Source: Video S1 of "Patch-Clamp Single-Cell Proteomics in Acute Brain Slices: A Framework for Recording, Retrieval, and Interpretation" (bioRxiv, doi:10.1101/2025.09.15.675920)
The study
The authors patch-clamp single layer 2/3 pyramidal neurons in 300 µm coronal slices of medial prefrontal cortex from 75-day-old Wistar rats, then pull the cell body out of the tissue with the same glass micropipette and identify its proteins by mass spectrometry. They ask how the retrieval step affects what is recovered.

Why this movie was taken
It documents the retrieval attempt for one neuron (#4), which was recorded in whole-cell mode in the slice beforehand. During withdrawal, light suction (-50 to -140 mmHg) is applied through the pipette while the cell body is moved toward the slice surface. Live differential interference contrast (DIC) imaging, greyscale, no fluorescent marker; one view inside a camera software window, with black margins. Playback is about 7 times real time; no clock or scale bar is visible in the two frames checked, and the frame interval is not stated. Many frames are duplicates (about 337 distinct of 1010).

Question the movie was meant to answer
What happens to the cell body, and to the tissue around it, while the pipette is being withdrawn?

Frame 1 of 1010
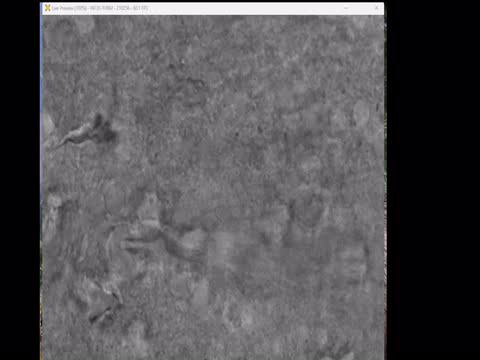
The system is a living layer 2/3 pyramidal neuron embedded in prefrontal cortex. Its soma holds the nucleus and most of the protein-making machinery, while its dendrites, axon and synapses are woven into neuropil with glia and vessels. Normally the plasma membrane, backed by the cortical cytoskeleton, keeps the cytoplasm separate from its surroundings, and adhesion and entangled processes hold the cell in place. Whole-cell recording has already opened a membrane patch, joining cytoplasm to pipette solution through a tight glass-membrane seal. Suction and withdrawal will now test whether the seal and membrane hold while the processes stretch or tear, and whether the soma comes out clean or brings neighbouring material along.

At this point the tissue appears largely continuous. DIC, which shows gradients in refractive index, reveals granular neuropil, several smooth, rounded profiles that are probably somata, and a few sharply shadowed, irregular structures that could be vessels or damaged processes. A tapered, roughly triangular profile, probably a pyramidal soma, lies beside strong paired shadows that extend into a blurred region, probably the pipette and tissue displaced by it. I cannot yet identify the target or the seal with certainty. No cavity or detached soma is evident, so this looks like a state before extraction, though one frame cannot show whether pulling has begun.

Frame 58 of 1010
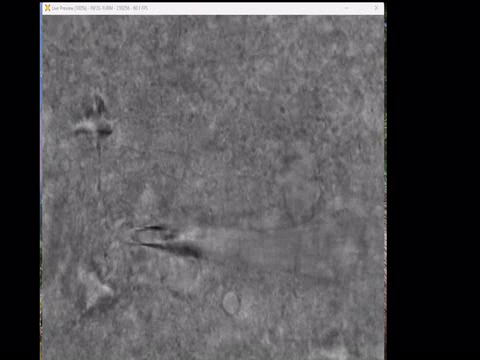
The patched neuron has not visibly come free. Early on nothing changes, then the focal plane shifts: neighbouring somata fade where they sit, while a smooth oval body and a large, faint rounded profile appear beside the pipette. Because cells across the whole field change together, this is mostly a different depth of tissue rather than a tissue response.

The paired shadows now resolve into the two glass walls of a tapering pipette, confirming the earlier guess. The triangular soma fades without following the tip, so it is more likely a neighbour than the target. Faint curved outlines just ahead of the opening could be the target's membrane, and a rounded edge later lies between the walls, possibly cytoplasm or membrane drawn in by suction, though optical sectioning of an angled pipette could produce it too. The tip appears slightly retracted, which may mark the start of withdrawal or only the new focus. No cavity or broad tissue drag shows, so adhesions and processes have not visibly given way.

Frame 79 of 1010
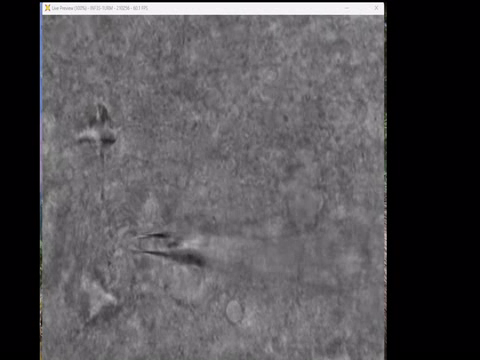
The target neuron still appears to be held in its surroundings, with no visible separation of a soma from the neuropil. Focus moves to another depth, stays there for most of the interval, then returns close to the starting plane. The pale conical soma beside the pipette sharpens and fades again without changing shape or following the tip, which supports its being an intact, unpatched neighbour.

Late on, the pipette, nearby somata and the distant vessel-like structure all shift together by about the same amount. Traction on one cell should be strongest near the tip and weaken with distance, so this is more likely movement of the view than adhesions stretching.

The tip's apparent retraction and the rounded edge between the glass walls also changed with focus, so my earlier suggestions of withdrawal and aspirated material are weakened. Suction may be loading the membrane, but these frames show neither cytoplasmic uptake nor a cavity. The faint curved outlines ahead of the opening remain the best candidate for the target.

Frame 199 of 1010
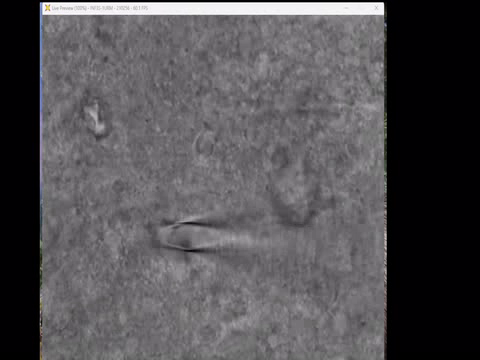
The patched neuron still cannot be seen leaving the tissue. For most of the interval the tissue around the tip holds steady, with the conical neighbour, the vessel-like structure and fine striations, perhaps neurites bundled or compressed ahead of the tip, all unchanged. Any suction is therefore not visibly dragging nearby cells.

Late on, focus sweeps shallower, then deeper, then shallower again, so somata across the whole field are replaced by others and return. At the deepest point a faint curved rim reappears just ahead of the narrow tip, much where it lay at the start. That recurrence makes it more likely to be a real outline, and it stays the best candidate for the target's membrane.

At shallower depths the pipette is cut where it is wider. There a ragged outline lies between the walls, and higher still a smooth rounded front crosses them. Each appears at its own width of glass, which roughly fits a pipette that has not moved. The ragged outline may be material inside or on the glass, perhaps cytoplasm from the earlier recording, while the smooth front could be an oblique section of the shaft. No cavity or torn process is visible.

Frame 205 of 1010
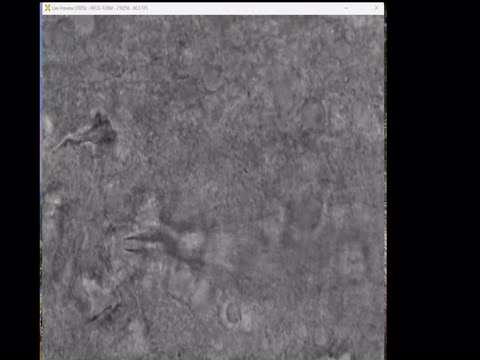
The patched neuron's surroundings are still mechanically intact, and no cell body has come away with the tip. The conical neighbour is back in its place beside the pipette with much the same shape, so neither suction nor traction has lastingly displaced this nearby cell. Other somata across the field appear and fade at the same time, as expected when focus passes back down through the starting plane and then somewhat deeper.

The glass walls now close to a narrow pair of points and the rounded front between them has gone. That favours my oblique-section reading of the front over a soma held at the tip. A shadow crossing the shaft could be blurred glass or compressed tissue; I cannot assign it to the target.

The vessel-like structure now shows a long tapering extension. It may be a branching capillary, but a shrunken, damaged neuron with its dendrite is also plausible, since slicing often injures cells. No cavity or torn process is visible.

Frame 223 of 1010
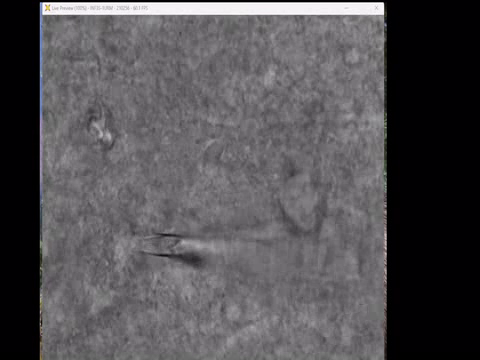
The pipette now begins to rise, with the target neuron still beneath it. The tip fades away while the conical neighbour, the vessel-like structure and distant somata stay sharp and in place. The tip was visible at this same tissue depth shortly before, so the glass has moved relative to the tissue rather than the focus changing alone.

As the tip leaves this plane, a rounded, soma-sized body emerges just where it had been, and the curved rim seen earlier ahead of the opening proves to be part of its edge. This is the best candidate yet for the target: the soma may be rounding up as the tip's pressure eases, or being lifted while its membrane and processes still hold it. The edge beside the conical neighbour is sharp but unmoved, suggesting that any strain is local.

Focus then moves, probably upward after the pipette, and cells across the field change together. A pale, curved cap lies against the glass just ahead of the opening, as expected if the soma is still sealed there. The ragged edge between the walls looks like the one seen before the tip rose, so it is not evidence of fresh uptake. Detachment is not visible.

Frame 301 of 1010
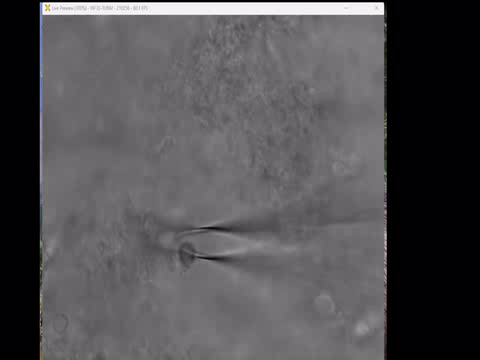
The target soma is now being lifted, held close against the tip. Focus steps repeatedly between the narrow end of the glass, a bright, thick-rimmed cap into which the glass lines run, and, just below that, a smooth, complete oval. This stacking is what a soma sealed to the tip would give, although an unattached cell just beneath it could look similar. The oval now lies at a tissue depth where only the wider shaft had been seen, and the tip is sharp at a shallower level than before, so both have risen. The smooth contour suggests that suction has not collapsed the cell.

The conical neighbour and vessel-like structure are still in place when focus reaches their depth, so most local adhesions are evidently holding.

The irregular outline inside the walls looks like the one present before the tip rose. It therefore does not show membrane or cytoplasm newly drawn in.

Focus finally reaches the uneven slice surface. The glass here is wider, so this is probably shaft rather than tip, and the dark rounded body against its lower wall may be surface debris or a damaged cell. It does not establish that the target has been freed.

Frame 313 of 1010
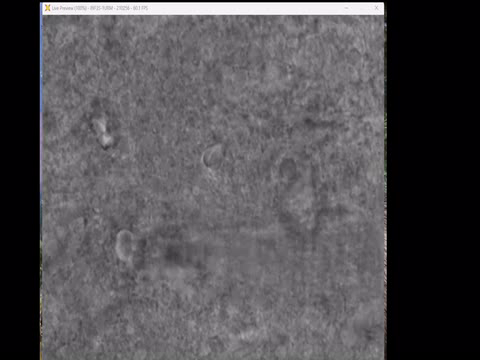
The target soma is again at the pipette tip, apparently still attached and still within the tissue. Focus drops quickly from the slice surface along the narrowing glass to the tip, where the smooth, soma-sized oval with a bright convex rim returns. The fine lines of the glass walls run into its near side before blurring out above it, as expected if the membrane is sealed to the tip.

The oval then holds its place and its outline becomes more complete, probably through a small focus change rather than swelling. Its smooth contour again suggests that suction has not collapsed it. Neighbouring cells and neuropil stay still, with no cavity or torn process visible, so detachment remains unproven. The dark body against the shaft is lost from view at depth, which favours surface material over the target.

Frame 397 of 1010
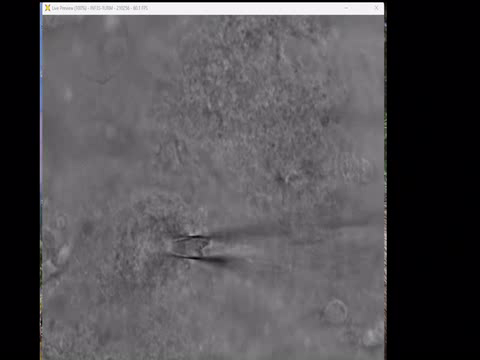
The target soma is being drawn further up and back along the pipette axis, good evidence that its membrane is still sealed to the glass. When focus returns to about the depth of the earlier oval, neighbouring cells have shifted only slightly with the view, but the oval has moved toward the pipette by about a further quarter of its width and shows a broader profile, as expected if its wider middle is rising into view. For about a third of the interval focus then rests on the narrow end of the glass, which meets a bright, rounded cap of the cell and barely changes, so the pull has probably paused. Later, at a depth where the tip had been sharp, the glass has gone and a pale, rounded body lies there instead. Tissue around it stays put, so neurites and adhesions are probably stretching or giving way locally, though no break is visible.

Focus then jumps to the uneven slice surface. Granular neuropil stays sharp around the glass, perhaps a mound lifted by traction, perhaps natural relief. A ragged outline again lies between the walls. It looks like the one present before the tip rose, so it adds no evidence for aspiration during the pull.

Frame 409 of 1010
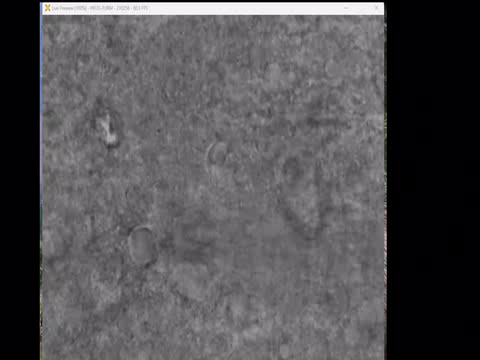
The probable target soma is still within the tissue and remains intact, with no sign yet that it has been pulled free. As focus drops from the slice surface past the narrowing glass, a pale round body becomes a broader oval with a crisp, smooth rim just ahead of the blurred pipette. Neighbouring somata sharpen at the same time, so its growing profile during this drop is probably optical sectioning rather than swelling. At similar tissue depth, though, the oval is now broader than earlier, as expected if the cell has risen a little more. The unbroken outline suggests suction has not collapsed it, although the sealed patch itself is out of view.

The oval then moves toward the pipette, but the vessel-like structure and other cells move with it by similar amounts. That makes it movement of the view rather than traction, unlike the earlier shift, in which the neighbours moved less than the cell.

At the surface, the ragged outline between the walls gives way to a short oblique streak as focus changes, which again speaks against reading it as freshly aspirated cytoplasm. A dark wisp against the shaft may be stuck neuropil or debris.

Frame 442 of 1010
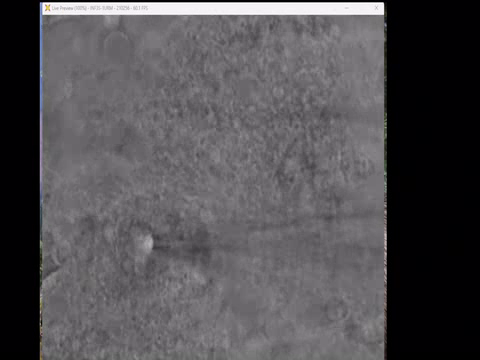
The target soma is now being lifted toward the slice surface on the pipette, the clearest evidence so far that its membrane is still held at the tip. Focus first climbs from the smooth oval to a pale body whose near side meets the narrow end of the glass, showing their junction again. Then, while the surrounding tissue stays in focus, the tip disappears and the body becomes broader and smoother, as expected if both rise and a lower part of the soma enters the plane. When focus follows upward, the tip and a bright cap of soma sharpen at a shallower tissue level.

Nearby neuropil is also sharp while tissue farther to one side blurs. Traction may be raising a local mound through adhesions and neurites, though natural surface relief could look the same. No cavity or torn process is visible, so the soma is probably raised but not freed. Suction has not visibly collapsed it.

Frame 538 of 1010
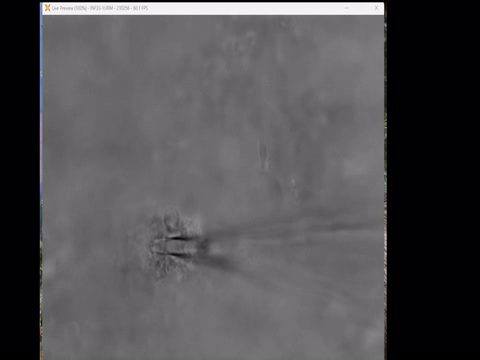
The pipette is now probably lifting the surrounding neuropil along with the target, so the soma has still not come out clean. Focus first climbs until a collar of granular neuropil around the glass stays sharp while the rest of the slice blurs. It then drops past the bright cap to a smooth, complete round soma, which suggests that the membrane has not collapsed under suction, and climbs again to the collar. At the depth where the glass tip had been sharp earlier there is now soma, so the cell has risen as the collar appeared. A patch raised this locally and centred on the pipette favours traction over natural surface relief. Entangled neurites, glia and extracellular matrix are probably passing the pull on the cell to its neighbours.

Focus then holds on short glass walls wrapped in granular material, with a thin-rimmed oval beside them. This section is probably just above the tip, with the soma below. The oval may be a damaged cell or membrane bleb rather than the target. The ragged front between the walls looks much as it did before the tip rose, so it is not evidence of aspiration during the pull. No tear or detachment is visible.

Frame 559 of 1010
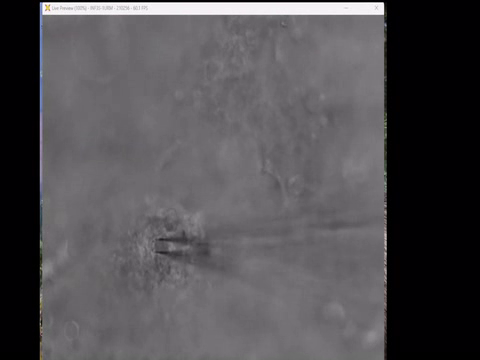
The target soma now probably sits level with the slice surface, still tied to a mound of neuropil that rises above it. When focus drops to where granular tissue is sharp across the field, a pale, roughly round body lies just ahead of the blurred pipette. A little higher, that body narrows to a bright spot meeting the end of the glass, and higher still the narrow tip sharpens inside the same collar of neuropil while the surrounding slice blurs. This stacking supports the earlier reading that the seal passes traction to the soma, and that adhesions and entangled processes pass it on to the neuropil.

Above the collar, small rounded bodies flank the shaft, probably blebs or damaged surface cells. The ragged material between the walls there looks the same as before the tip rose, so it does not show new aspiration. The collar looks much the same on each return, so the changes are mainly focus. No tear or detachment is visible.

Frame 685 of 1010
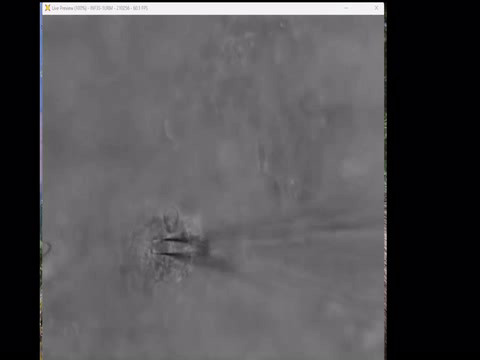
The tissue around the pipette has settled into a standoff: the collar of neuropil stays raised around the tip, and the target has not visibly come free. After a slight early refocus, the collar and glass barely change, so adhesions and entangled neurites are probably balancing whatever pull remains, or the operator has paused. The pale material between the walls does not advance up the glass, so there is no visible sign of continuing aspiration.

The thin-rimmed oval beside the tip is now a clear teardrop, tapering toward the glass. Its low contrast suggests watery contents, as in a membrane bleb or a swollen, damaged cell, but it keeps its size, so it is not visibly swelling. Its late fading is probably slight defocus.

Late on, a curved body and a pale streak appear away from the collar. If they are debris drifting in the bath, the collar stands above the surrounding slice surface, supporting a lifted mound.

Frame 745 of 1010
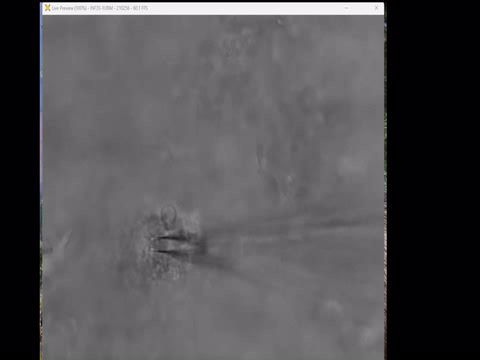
The standoff continues: the target neuron has not visibly come free, and the raised neuropil keeps its grip around the glass. The granular collar holds its shape, and the pale material between the walls advances no further, so any suction is not visibly drawing in more membrane or cytoplasm. The small late shift of tip and collar is shared by distant tissue, making it movement of the view rather than adhesions yielding. Entangled neurites, glia and matrix are probably still sharing the load, though the operator may simply be waiting.

The thin-rimmed teardrop ends as a rounder, more closed oval of similar size, which fits a slight focus change on a stable bleb or damaged cell better than active swelling.

Away from the collar, the curved body fades almost in place before a pale oblique streak appears beside it. That weakens my drifting-debris reading, and with it that support for a lifted mound; frayed processes anchored to the cut surface are also plausible.

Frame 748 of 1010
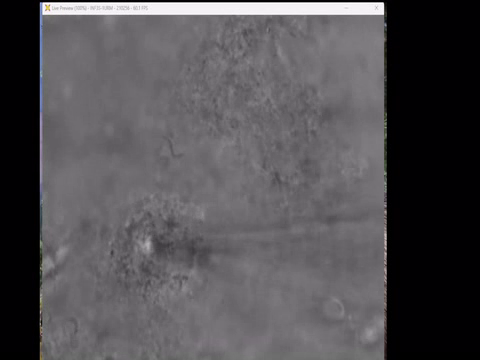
The target soma is probably still just beneath the pipette tip, inside a mound of neuropil that widens toward its base. Nothing moves at first, then focus drops abruptly. The glass walls and teardrop blur out, and a bright spot appears just ahead of where the tip ended, surrounded by a broader granular ring than the collar above. The bright spot fits the top of the soma at its junction with the glass, as in the earlier descent, although compressed tissue is possible.

The widening is what traction passed outward through entangled neurites, glia and matrix would produce. However, a large patch of neuropil away from the pipette sharpens at this same depth, so some of the relief may be natural slice unevenness.

The pale oblique streak becomes clearer in the same place, favouring anchored surface material over drifting debris. A rounded, thin-rimmed profile farther away is probably another surface cell or bleb. The simultaneous change across the field reflects focus, and no tear or detachment is visible.

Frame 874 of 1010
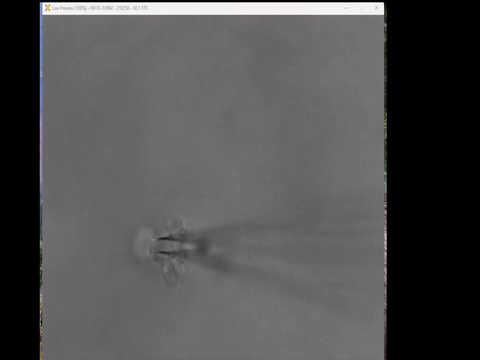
The target soma now comes out of the neuropil, held at the pipette tip. Early in the interval it still sits in the mound: the tip is ringed by granular collar, and a smooth, intact oval lies in the tissue below, higher than before because it fills tissue depths where only its narrow cap had been. Cells outside the mound are unchanged at those depths, so the pull stays local. From about frame 811 the soma, as a bright spot, and a ring of neuropil three to four times its width stand sharp above the blurred slice, so both have been raised clear of the surrounding surface.

Within some ten frames after 819 the ring shrinks away and the tip appears without its collar. By 849 a rounded body of similar size lies just below the tip in featureless surroundings, probably bath. The break itself is not visible, but neurites and adhesions have probably torn or slipped while the seal held. Fine processes may still trail out of focus.

The smooth outline suggests that the membrane stayed closed or resealed, and the body is nearly as large as the oval in the tissue, which favours a whole soma over a small fragment. The cell is not clean: shreds of probable neuropil and the teardrop cling to the glass. The teardrop has travelled with the pipette, so it is attached material rather than a cell left on the slice surface. Suction has not visibly drawn the whole body inside.

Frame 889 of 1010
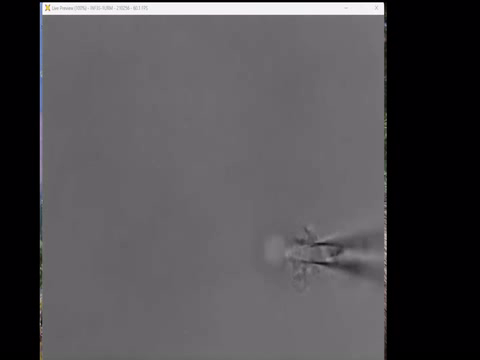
The freed cell body is being carried through the bath on the pipette, which strengthens the detachment reading. The sharp plane passes from tip to oval body to almost featureless fluid below it, then back through the body to the tip, as expected if the cell rises and focus follows. No neurite or strand of neuropil sharpens beneath the body, although a thin trailing process could escape detection.

The body moves sideways with the glass over several soma widths and keeps much the same size and smooth rim. With no tissue in focus, I cannot separate pipette motion from movement of the view, but an unattached cell would be unlikely to stay at the tip through the apparent rise. The membrane seal is therefore probably still bearing the load.

The ragged shreds and teardrop travel too, so neighbouring material is co-retrieved. The granular material ending in a curved front between the walls resembles what lay there before the tip rose, so it is not evidence of uptake during the lift; most of the soma remains outside.

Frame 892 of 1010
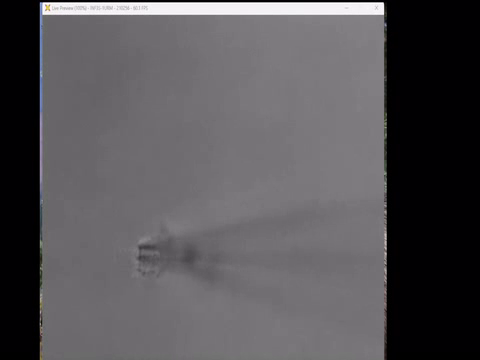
The cell body is seen plainly held at the pipette mouth, then becomes very faint as focus changes. As focus comes level with the tip, a smooth, thin-rimmed oval about the size of a soma meets the open end of the glass directly, with featureless bath around it. This is the clearest support yet for a membrane seal carrying the freed cell, with its outline intact and most of its volume outside.

At the end of the interval the glass has moved slightly sideways and the oval has lost nearly all its contrast, leaving at most faint traces ahead of the tip, about where its far edge lay. The glass and the clinging shreds change their contrast at the same time, so a change of focus explains the fading better than loss, although one such frame cannot settle it. No fragments are seen, and no body is seen entering the glass.

The dark patch inside the shaft keeps nearly the same distance from the tip, so it is not evidence of fresh uptake. Some neighbouring material still clings to the glass.

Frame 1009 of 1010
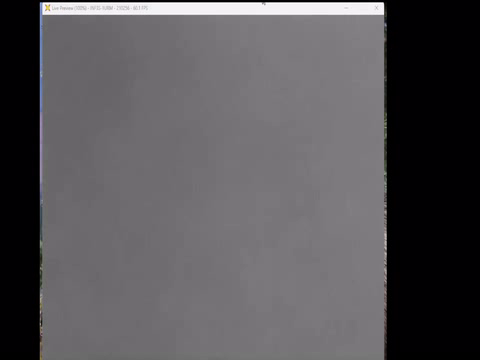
The cell body is still held at the pipette mouth, which settles its earlier fading as a matter of focus. A smooth, pale, rounded body of similar size lies ahead of the glass again and again while the pipette shifts through the bath and focus moves up the shaft and down below the cell. The seal is therefore probably still holding, with most of the body outside and suction not visibly drawing it further in. Its low-contrast interior shows no clear nucleus. Its height is close to that of the oval in the tissue, so a whole soma is likelier than a bare, membrane-wrapped nucleus, though a large bleb remains possible.

Around frames 977 to 979 focus drops far below the cell to the slice, where continuous granular neuropil and a long, smooth, probably vascular structure are sharp. The retrieval site cannot be recognised there, so neither a hole nor a relaxed mound is shown. When focus climbs back, the body is still on the tip, well clear of the tissue.

Ragged shreds, probably torn neurites, glia and matrix, cling to both sides of the glass, with small rounded bodies among them, so their proteins could be collected with the neuron's own. In other patch-pipette sampling from acute slices, messenger RNA from neighbouring cell types is often picked up too (PMC6187980). The material between the walls still resembles what was there before the lift.

Finally, from about frame 1001, the pipette is gone between one view and the next and the field stays empty; whether the cell survived that last step is not shown.

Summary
A layer 2/3 pyramidal neuron is bound into cortex by adhesions, matrix and entangled processes, while a glass-membrane seal ties it to the pipette, so retrieval pits the seal against the tissue. No clock is shown, so times are frame numbers. Until about frame 205 most changes came from focus, and neighbouring cells stayed in place. Between 207 and 217 the tip rose out of a tissue plane that itself stayed in focus, uncovering a soma-sized body; by 265-297 that body formed a bright cap on the tip with a smooth oval below. It then rose in steps: at each tissue depth, glass shaft or tip was later replaced by soma. A granular collar surrounded the glass from about 443, probably neuropil lifted through those attachments, and collar and cell held almost still from about 560 to 745. By 811-819 soma and a ring of neuropil stood clear of the blurred slice. Within some ten frames the collar was gone from the tip, and by 849 a smooth oval body lay below it in bath, so the attachments had probably torn or slipped. The body was then carried at the pipette mouth, with shreds attached, until about 999. The last field is empty.

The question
The movie answers most of it. The cell body was lifted, held up by its surroundings and then freed at the pipette mouth, with a smooth outline, nearly its earlier size, and most of its volume outside the glass (frames 207-442, 811-849 and 849-999). The authors' own description, that neuron #4 stayed intact with whole-cell access kept, fits this, although the images alone cannot show the seal. The tissue did not let go cleanly: a local collar rose around the tip (443-823) and ragged material left with the pipette, while cells outside the mound stayed in place as late as 801. Material between the glass walls gives no evidence of aspiration during the pull, because a similar outline was there at 165-177, before the tip rose. The moment of separation, any trailing neurites and the hole left behind are not shown; focus returned to the slice once (977-979), but the retrieval site could not be recognised.

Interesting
First, the collar suggests that pulling one soma loads a patch of neuropil three to four times its width, which could add glial and synaptic proteins to the sample. A similar raised ring forms in the authors' movie of neuron #1, so traction is likelier than chance relief. I am fairly confident of the clinging material, less so of its composition; off-target transcripts are a known problem when patch pipettes sample acute slices (PMC6187980). Labelled astrocytes and neurites, plus glial and presynaptic markers in the proteome, would test this.

Second, a thin-rimmed teardrop beside the glass kept its size and left with the pipette. It could be a bleb of the target or a damaged neighbour; I am confident it travelled, but not of its origin. Dye in the pipette would fill it if it is continuous with the target.

Third, the freed body was close to the height of the oval in the tissue, and stayed smooth. In protocols that extract the nucleus under suction, the soma visibly shrinks or the nucleus comes to the tip, and the membrane stretches and seals around the nucleus (PMC8428855). The size here favours a whole soma with resealed stumps, though no nucleus is clear. A DNA stain, a membrane dye and continuous seal-resistance and capacitance recordings could settle it.

